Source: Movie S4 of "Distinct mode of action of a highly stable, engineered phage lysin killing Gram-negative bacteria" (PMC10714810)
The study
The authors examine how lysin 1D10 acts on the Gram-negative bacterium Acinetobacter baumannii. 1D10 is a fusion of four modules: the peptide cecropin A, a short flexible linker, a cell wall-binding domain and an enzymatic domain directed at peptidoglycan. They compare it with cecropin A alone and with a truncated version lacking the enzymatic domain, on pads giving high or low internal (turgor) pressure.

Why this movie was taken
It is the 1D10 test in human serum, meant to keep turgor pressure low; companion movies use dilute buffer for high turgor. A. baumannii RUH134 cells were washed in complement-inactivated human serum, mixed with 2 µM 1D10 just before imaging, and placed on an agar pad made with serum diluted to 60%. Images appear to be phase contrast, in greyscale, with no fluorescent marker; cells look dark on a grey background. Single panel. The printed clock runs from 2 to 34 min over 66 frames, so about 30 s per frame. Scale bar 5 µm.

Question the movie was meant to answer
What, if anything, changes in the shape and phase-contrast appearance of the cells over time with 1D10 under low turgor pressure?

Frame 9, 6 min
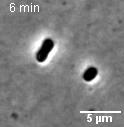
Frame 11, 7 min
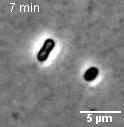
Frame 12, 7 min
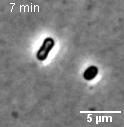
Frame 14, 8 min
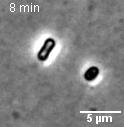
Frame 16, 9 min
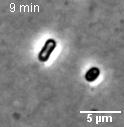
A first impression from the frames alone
Pale-core state is transient, and the two cells move through it in opposite directions at the same time. Seen: each cell goes from uniformly dark to a core paler than the medium inside a dark rim, then slowly darkens again. Between about 10 and 13 min the longer cell's core is fading while the shorter cell's core is brightening in the same images. Focus drift, illumination change or pad drying shared across the field would not easily do this. The bright fringe strengthens as the core pales and the outline shrinks, whereas simple emptying should weaken the fringe. Inference: cytoplasm condenses by losing water and ions until phase contrast reverses, then rehydrates or slowly loses macromolecules. The final dark state resembles the start but need not be recovery. A pale, 'ghost-like' phase image may therefore be misread as loss of contents.

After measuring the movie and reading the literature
Pale-centred state in lysin-treated bacteria is temporary
In human serum, two bacteria treated with the lysin turned pale in the middle, as if emptied, exactly when their optical signal was strongest; each did so on its own schedule and then slowly darkened again.

No direct mass, volume or focal-stack test exists here, so what follows about cause is inference. What is seen is firm: 2 of 2 cells begin dark, develop a pale centre inside a dark rim, then darken slowly. The longer cell peaks at frame 17, the shorter at about 27. Between frames 17 and 25 one falls while the other rises, well beyond error, so lighting or focus shared across the field cannot be the cause. One correction: only the shorter cell's average core exceeds the medium; the longer cell's just reaches it.

The cycle recurs in both other serum movies: in three staggered bodies with the truncated fusion, and more weakly with cecropin, where brightness shifts. In 0 of 3 buffer movies did cores return, but those end at 12-20 min. Serum may hasten the return; the shorter buffer movies leave that open.

Pale does not look empty. The unsaturated outer fringe is strongest when the core is palest, up 71-73%, then falls back. A simulated rod with rising refractive index reproduces rim, core and fringe together; defocus does not. The optics are assumed, and a core paler than medium needs a strongly absorbing phase ring.

The first reader proposed water loss, then rehydration or loss of macromolecules. Shrinkage is probably real, because rising contrast should enlarge the outline. Yet shrinkage at constant mass raised the modelled fringe by no more than 19% across 36 model settings. In 13 of 13 fusion-treated objects the measured gain was larger, 31-98%; with cecropin in buffer it was 12-16%, or 22-24% without background normalization. Binding or uptake of fusion protein would fit, but there is one movie per condition and display processing may differ. I give this 18%. Rehydration is not a full account of the return: the longer cell and S7 bodies re-expand, the shorter cell does not visibly. Black clipping means the final dark state cannot be called recovery.

The paper calls this a gradual contrast change and redistribution of content. Fig 2C shows this very cell, already darker at 17 min, without comment. The Fig S2 graph could not be opened; its caption counts reorganization and bulging only. The nearest opened paper describes shrinkage and peptide flooding in E. coli under LL-37, not this cycle. Contrast reversal is ordinary optics; what is left is the time course, its staggering, and a warning that a ghost-like image need not mean an empty cell. Quantitative phase imaging with a focal stack would decide.

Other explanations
1) Emptied ghost at the pale stage, about 5%. For: pale look. Against: fringe strongest then; short core brighter than medium. 2) Shared focus, illumination or pad drift, about 3% as main cause. For: early speck change. Against: opposite simultaneous slopes, flat texture, staggering in S7. 3) Cell-by-cell defocus or tilt, about 7%. For: in the model moving 0.3-0.4 um changes the outer fringe by up to about 40%. Against: it degrades the near fringe or dark outline instead of giving both with a pale core, and settling into focus changed the outer fringe by +3 to -29%, the wrong direction for the observed gain. 4) Pure condensation then rehydration, the first reader's main account, about 25%. For: shrinkage; re-expansion of the long cell and S7. Against: fringe gain beyond the model; short cell. 5) Internal redistribution with unchanged total optical mass, the paper's phrase, about 15%. For: uneven cores. Against: the outer fringe, a whole-cell signal, rises by over half. 6) Medium index falling as serum meets the 60% pad: minor; does not explain staggering or the rise in buffer.

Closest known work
Nearest opened: PMC6338858 (passages). LL-37 on E. coli; same: cells shrink in phase contrast and peptide floods and stays in the cell (abstract: about 10^8 copies, about 90 mM). Differs: other peptide and species; no pale-core cycle in the passages read. PMC11774018 (opened, passages): LL37 on E. coli; same: staggered cell-by-cell action and sudden peptide uptake; no contrast cycle in passages read. PMC10714810 (opened): source; same movie, pale change shown as redistribution. PMC9181539: search result only, not opened; quantitative phase imaging of single E. coli, the right kind of method. LEFT AS NEW: the time course of pale-then-dark in serum, its staggering, and the fringe evidence that the pale cell is not empty. Absence rests on 10 searches of open papers.

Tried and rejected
First simulation had the phase-plate sign reversed (corrected). At 20% ring transmission the model did not give a core paler than medium up to index step 0.10. Subpixel width and length were dropped: contrast biases them and axis flips at f25 and f28 spoil the short cell. S5 fringe numbers are confounded: background 147 to about 200. End areas of three edge or pale cells in S1 and S6 are segmentation failures, so their late values are weaker. A grey nub at the long cell's lower pole from about f21 was seen but not tested as bulging. Viewing Fig S2 failed.

